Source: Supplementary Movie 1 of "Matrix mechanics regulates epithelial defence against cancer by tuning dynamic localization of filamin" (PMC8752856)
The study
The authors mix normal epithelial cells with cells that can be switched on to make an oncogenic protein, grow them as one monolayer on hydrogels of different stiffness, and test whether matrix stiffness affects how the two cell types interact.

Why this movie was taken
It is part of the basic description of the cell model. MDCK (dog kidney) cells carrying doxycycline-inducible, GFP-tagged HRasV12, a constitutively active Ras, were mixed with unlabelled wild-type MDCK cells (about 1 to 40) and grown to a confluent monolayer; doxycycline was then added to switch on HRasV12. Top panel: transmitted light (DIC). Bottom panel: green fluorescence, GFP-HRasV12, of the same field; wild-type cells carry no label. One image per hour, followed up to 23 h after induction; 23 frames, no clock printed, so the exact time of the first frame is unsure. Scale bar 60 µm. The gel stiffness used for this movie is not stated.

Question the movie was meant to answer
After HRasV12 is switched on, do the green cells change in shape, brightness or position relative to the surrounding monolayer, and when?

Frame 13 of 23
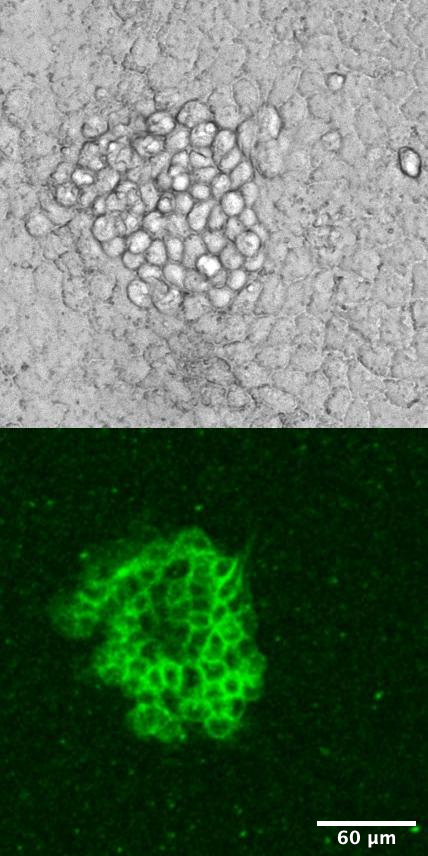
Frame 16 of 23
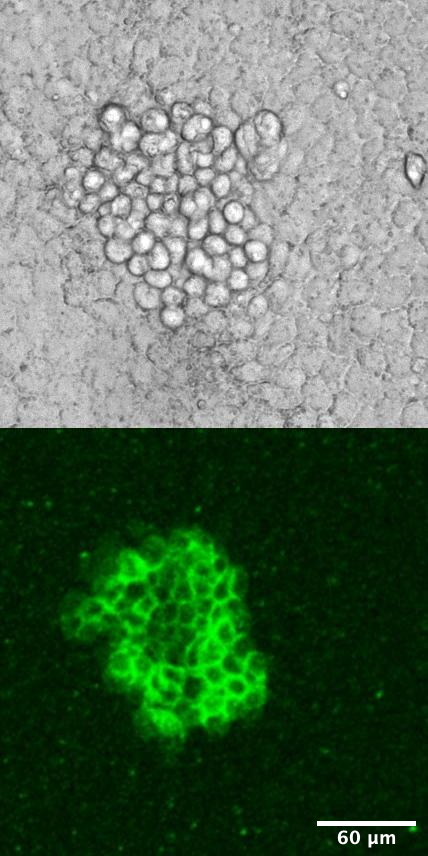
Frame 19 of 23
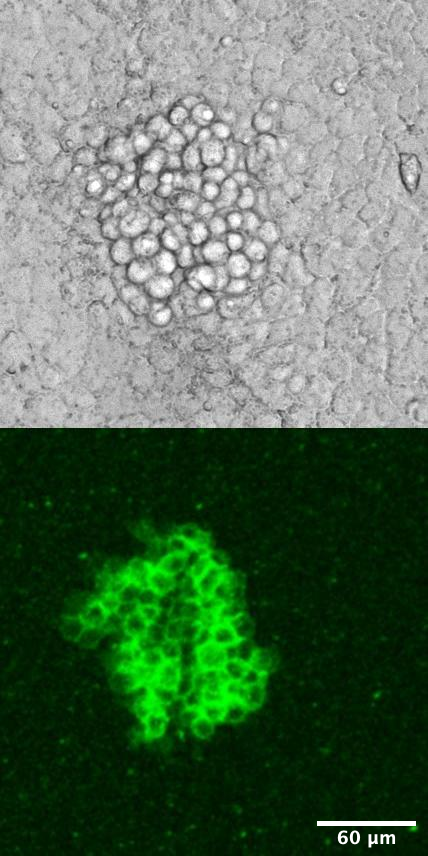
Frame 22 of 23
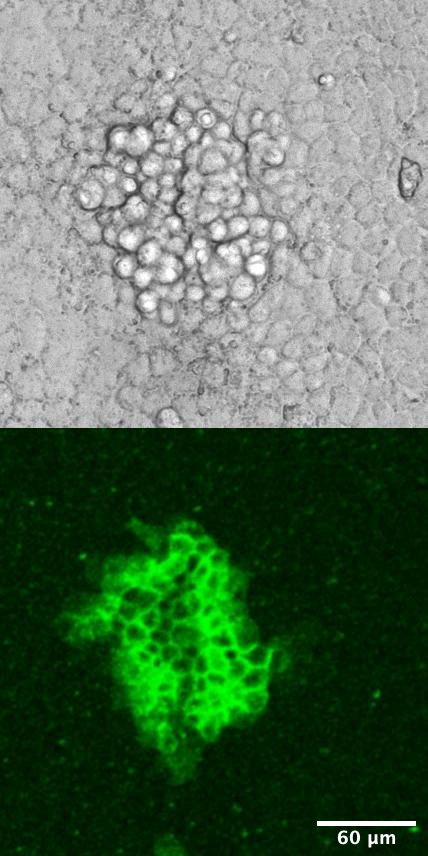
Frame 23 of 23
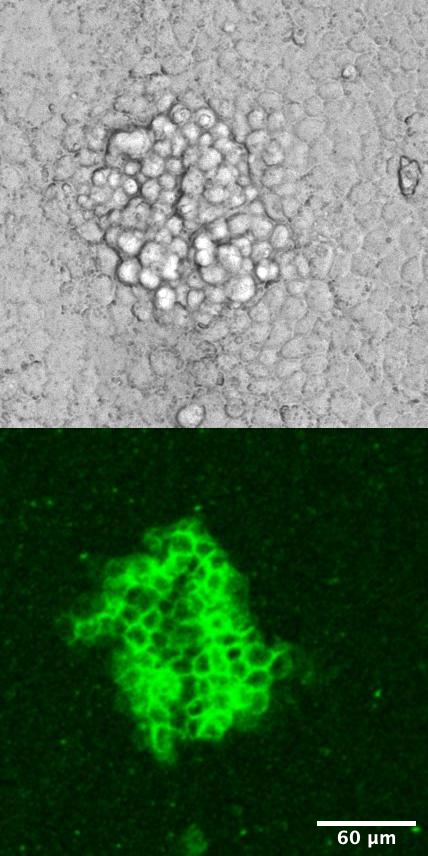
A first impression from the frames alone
The detached labelled cell behaves like a tethered or crawling cell rather than a passively shed one. Seen: a round body with faint GFP appears outside the rim in frame 20, stays for an hour, lies roughly 25-30 µm farther out in frame 22, then shifts sideways in frame 23. In frames 20-21 faint label lies between it and the rim, and in frame 21 this forms a wide T shape that is gone in frame 22. Inference: this could be a broad lamella of a motile mutant, a membrane tether that snaps before the jump, or a basal protrusion beneath wild-type cells. Other MDCK work describes both apical extrusion and basal protrusions of RasV12 cells, so it matters which this is. A loose cell drifting in medium, with unrelated haze, remains possible.

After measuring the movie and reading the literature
Faint patch at colony edge, origin uncertain
Late in the one colony filmed, faint Ras-labelled material spreads beyond the edge for about three hourly frames beside a loose round labelled cell; it most likely comes from edge cells, but no test available here shows whether the loose cell is tethered, crawling or drifting.

The tests that would settle this (height, minutes-scale imaging, a wild-type label, a viability dye) cannot be run on this hourly single-view movie. What follows concerns one event in one colony.

About 20 hours after HRasV12 is switched on, the colony is a heap of rounded cells. In frame 20 a round, faintly green body about 15 µm wide appears some 35 µm beyond the lower rim. It stays for an hour, is about 30 µm farther out in frame 22 and about 14 µm to the side in frame 23. Image drift is below a pixel per hour. The body is clipped in frame 22, and its identity across that gap is inferred.

The faint label is real: in frame 21 it forms a bar about 55 µm wide at 44-68 counts, against 31 and at most about 41 elsewhere. The first reader's sequence needs correction. In frame 20 the patch is separate from both rim and body within noise; in frame 21 it joins both in projection. In frame 22 the arms are gone, but a brighter wedge remains fused to the rim although the body has left; it mostly pulls back by frame 23.

I favour, at about 55%, a transient protrusion of rim cells overlapping in projection with a loosely held round cell. The lasting wedge supports this, as does weaker haze at the right rim without any body. In Movie 2, HRasV12 cells on 90 kPa gel extend dim fans and strands beyond 15 µm in 13 of 30 frames. The body is round in 4 of 4 frames.

Several measurements go against this. The frame 20 patch is not joined to the rim. The T reaches 40 µm including the body, while other rim haze in frames 2-23 reaches at most 19 µm, and the right-rim haze 15 µm. Movie 5 shows only short fringes in 25 sampled frames. Other loose bodies hardly move in an hour, so passive drift of 30 µm is inferred, not shown. Tether (15%) and self-propelled cell (12%) therefore stay open; neither is demonstrated.

The source paper reports long basal protrusions from HRasV12 cells that fail to extrude on stiff gel (Fig. 1d). Its panels of what appears to be this colony stop at 7 hours. A related study found RasV12 cells on normal monolayers stay as tight, unspread clusters. What remains is small: protrusion-like label at the rim of one colony presented as extruding, on a gel of unstated stiffness.

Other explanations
A. Membrane tether that breaks between frames 21 and 22 (about 15%). For: continuous label in frame 21, then a 30 µm step; shared axis and onset. Against: gaps at noise level on both sides in frame 20; the bar runs about 55 µm across the axis; a rim wedge remains.
B. The round cell is motile and the T is its lamella (about 12%). For: steps of 30 and 14 µm; the patch is detached from the rim in frame 20. Against: that patch is detached from the body too; body round in 4 of 4 frames, no lamella with it in frames 22-23. Two hourly steps cannot separate crawling from drift.
C. A separate dim labelled cell lying between rim and body, which then joins the colony (about 10%). For: the frame 20 patch is an island; in frame 22 a small rounded cell is at the rim near (168,314). Against: no such cell outlined in DIC in frames 20-21.
D. Out-of-focus light or debris (about 5%). Against: sharp arm edge, absence in frames 18-19, the wedge that follows.
E. Other (about 3%), including a dying or dividing cell; no viability marker and no daughters seen.
Separately, the frame 22-23 body could be a different cell entering from the image edge (roughly 1 in 10); this can be combined with any reading above.

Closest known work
Nearest: PMC8752856 (source, opened). Same: long basal protrusions from HRasV12 MDCK cells. Differs: reported for unextruded cells on stiff gel. Left as new: only that protrusion-like label appears at the rim of one colony presented as extruding, stiffness not stated.
PMC6548300 (opened): RasV12 cells dropped on normal MDCK monolayers do not spread and stay on top as tight contractile clusters; it also recalls basal protrusions when EphA2-ephrin signalling is reduced. Same: both behaviours. Differs: fixed cells at 24 h on glass, no loose cell followed.
PMC7080752, PMC5345014 (opened by keyword): no match for 'basal' or 'protrusion'. PMC8514103 (by keyword): only a reference-list hit.
Hogan et al. 2009 is a recalled lead, not found by the searches and not read.

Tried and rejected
Template matching of the body and of loose unlabelled bodies failed after a few frames (about 0.5), so there is no reliable passive-drift baseline: passive drift is inferred, not shown. Where matching holds (small bright body, frames 1-5) steps are 1-3 px/h, and by eye other loose bodies mostly stay in place for hours; this goes against easy passive drift of 30 µm in an hour. Tracing the body to the rounded rim cell at (160,314) in frame 19: similar size, but the body's GFP is about half, so origin is open. Movie 2 lengths depend on threshold and under-read thin strands (frame 8 reads 9.7 µm although a longer strand is visible). A 35-px-wide column-maximum test of the gaps was dropped because bright speckles dominate its null (95th percentile 50).

